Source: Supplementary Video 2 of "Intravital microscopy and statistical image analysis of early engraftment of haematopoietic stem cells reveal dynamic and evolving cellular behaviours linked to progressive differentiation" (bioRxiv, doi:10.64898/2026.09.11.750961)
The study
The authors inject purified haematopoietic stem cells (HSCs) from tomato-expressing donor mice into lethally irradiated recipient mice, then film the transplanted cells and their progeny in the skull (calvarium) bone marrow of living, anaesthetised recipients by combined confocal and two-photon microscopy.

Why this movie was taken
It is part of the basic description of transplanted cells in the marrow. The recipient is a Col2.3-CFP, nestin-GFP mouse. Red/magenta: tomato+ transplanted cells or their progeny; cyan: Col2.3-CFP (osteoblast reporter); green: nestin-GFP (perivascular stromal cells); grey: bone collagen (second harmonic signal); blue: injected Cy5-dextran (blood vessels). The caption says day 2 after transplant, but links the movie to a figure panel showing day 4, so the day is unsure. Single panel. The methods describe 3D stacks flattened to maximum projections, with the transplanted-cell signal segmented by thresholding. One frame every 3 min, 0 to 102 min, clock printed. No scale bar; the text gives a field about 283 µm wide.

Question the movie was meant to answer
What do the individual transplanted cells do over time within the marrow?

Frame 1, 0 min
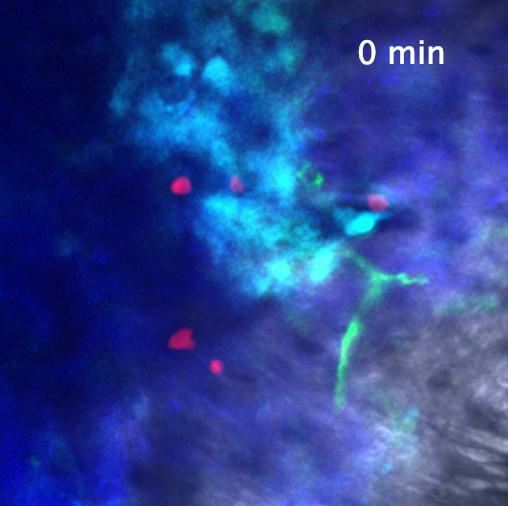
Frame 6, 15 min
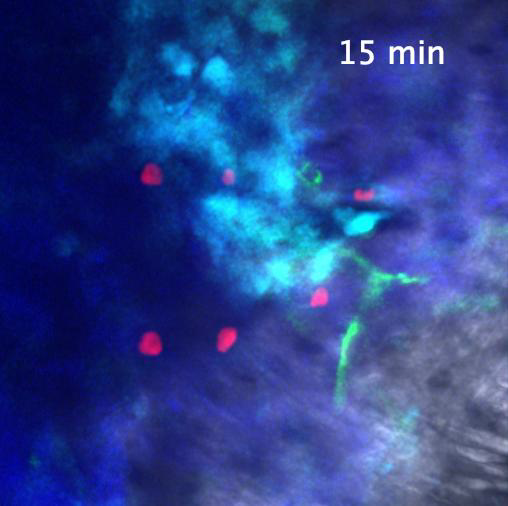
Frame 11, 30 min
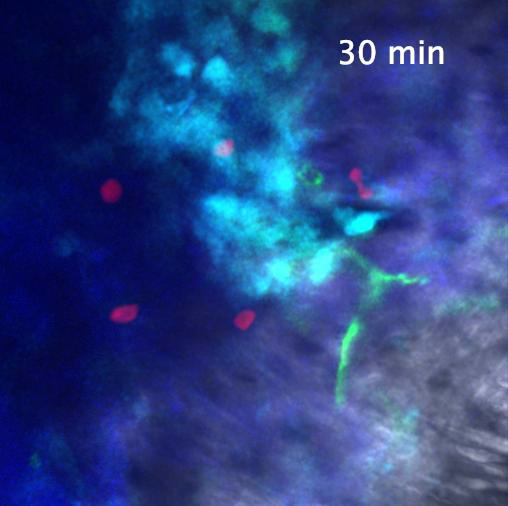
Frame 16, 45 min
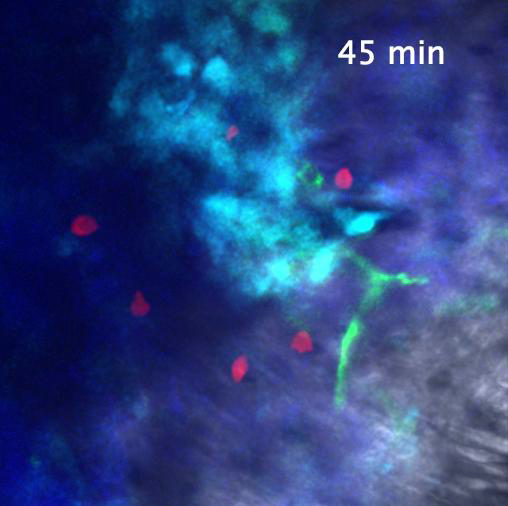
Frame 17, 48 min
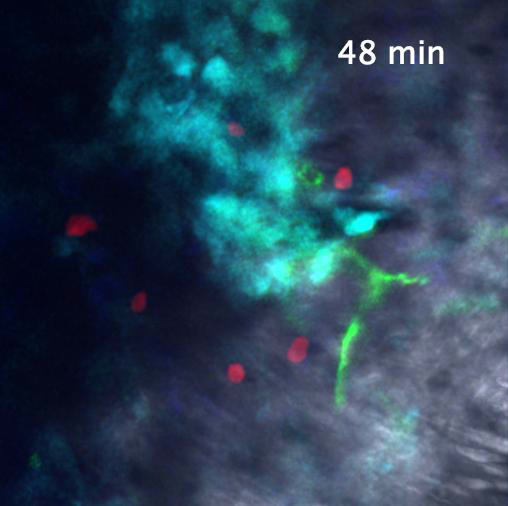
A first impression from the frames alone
Two cells in succession go from the bright osteoblast to the same nestin-GFP spot. Seen: the first cell starts against the bright osteoblast, stretches into a dumbbell at 24-30 min and reaches the nestin-GFP ring, where it stays. At 72 min another cell appears just above that osteoblast, on the first cell's earlier path, and moves to the same spot, merging with the resident in projection by 93 min. The thin bridge seen at 78-81 min lies within a few micrometres of where the first cell was pinched. Inference: a fixed corridor with a narrow gap, leading to an attractive or trapping site, could explain both the pinched shapes and the shared end point. This is separate from the route reuse in the lower marrow. The second cell could instead be drawn by the first, and its bridge may be contact with the resident rather than squeezing.

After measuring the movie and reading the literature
Second marrow cell follows and joins a first
In one film of living skull marrow, one transplanted cell crept to a spot beside a small nestin-GFP structure and stayed, and about half an hour later a second cell came into view on the same projected path and settled against it; why it did so is untested, and the film does not show a squeezing gap or a site that attracts or traps cells.

What could not be tested comes first: depth, vessel position, and arrivals at matched sites without nestin-GFP are not available from flattened frames, so the cause is open. The event is one in one movie, with 0 of 3 other movies showing the full sequence.

The event itself is real in projection. One transplanted cell begins about 3 um from the bright osteoblast, moves about 23 um in 45 min and settles beside the nestin-GFP ring. At 72 min a smaller, dimmer cell appears about 9 um from the osteoblast, mid-way along the first cell's path. All four of its separable positions lie within 0.6-3.0 um of places the first cell had been, and from 78 min the two stay joined to 102 min. The field does not drift. 'From the osteoblast' is therefore shown for the first cell only.

The squeezing reading fails. The first waist, 2.5 um at 30 min, is within one cell. The later bridge is 5-6 um away and lies between two bodies whose joint area is close to their sum just before. At the first waist's position the second cell is 9-11 um wide. The bridge is contact or overlap, as the first reader allowed.

Shared path is the stronger part. Random placement matches an earlier track as well as the second cell does in 1.8% of trials. The same search finds one other case: C1 retraces C2's path within 3.2 um in lower marrow, away from the ring. That makes 2 of 8 cells, chosen after looking. It weakens my first reading of plain wandering, favours reusable lanes, and does not favour this nestin spot in particular.

The attracting or trapping site is weakly supported. The paper draws C4 coming near the other side of the ring and returning. Another pair, C1 and C9, meets and parts elsewhere. In Video 3 a cell is within 10 um of nestin-GFP in only 4 of 120 frames; in Video 1, against me, one lingers close for most of the film. In the paper's data speed does not depend on nestin distance.

Fig. 2B plots the outcome, C5 and C8 together at the spot, still so in its last panel; the text does not discuss sequential arrival or shared paths. Panel times and the day label disagree with the movie. The nearest opened paper describes progenitor 'hotspots' at vessels.

I put wandering with contact at 0.47 and lanes set by structure at 0.33. The 3D stacks and C8's coordinates would decide.

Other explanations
(a) Marrow structure confines cells to reusable lanes, without attraction: about 0.33. For: 2 of 8 cells retrace an earlier cell's path more closely than random placement gives, one of them far from the nestin spot. Against: no lane or gap is visible; C8 enters mid-path with only 8 um resolvable; cell 2 is wide where cell 1 was narrow, so a fixed narrow gap is contradicted in projection, while a wider lane is not.
(b) The second cell is drawn by the first, or follows its trail: about 0.09. For: a process bridges them at 78 min; they stay together. Against: C1-C9 touch and part; one case.
(c) The nestin-GFP site attracts or holds cells: about 0.05. For: 2 stay; a Video 1 cell lingers by nestin-GFP. Against: C4 comes close and returns; Video 3 cells are near only briefly; no speed effect of nestin proximity; the second retracing event is away from this spot.
(d) Different depths, projection only: about 0.04. 12-14 slices at 3-5 um are flattened. Against: bridge and joint rearranging outline.
(e) Second object is a daughter or fragment of the first: about 0.02. It appears separated by a gap, dimmer (red 133 against 173) and enlarges as it approaches; the paper labels it as a new cell.

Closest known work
Nearest opened: PMC4960315 (passages): marrow 'hotspots' where haematopoietic stem/progenitor cells make stable contact with vessels. Same: cells visiting and staying at microenvironment sites. Differs: distance zones to vessel and bone; no one-after-another arrival by one path at one nestin-GFP spot in the passages read. Left as new: only the 2D path match of a following cell, one event here plus one elsewhere in the field.
PMC4649139 (opened, passages): transplanted HSCs move until they stop near bone, proposed as the niche; passages read do not describe one cell following another.
PMC9346000 (opened, passages): neonatal HSC entry by bone-penetrating vessels; different age and route.
PMC5669471, PMC5343427 (not opened): longitudinal imaging of marrow engraftment.
Rashidi 2014, Upadhaya 2020, Lo Celso 2009: seen only as citations in this preprint or in opened papers.

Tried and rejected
Fixed narrow gap: necks 5-6 um apart, second neck between two bodies, cell 2 wide at the first neck. Drift. Splice at the colour change: positions continuous. C4 as the cause of cell 1's enlargement at 60 min: C4 was about 80 px away. Pure chance for the path match: not rejected outright, since segments were chosen after looking (87 moving segments, 2 hits). Random-site test used automatic tracks with C8 merged into C5 and some identity swaps; rough only.

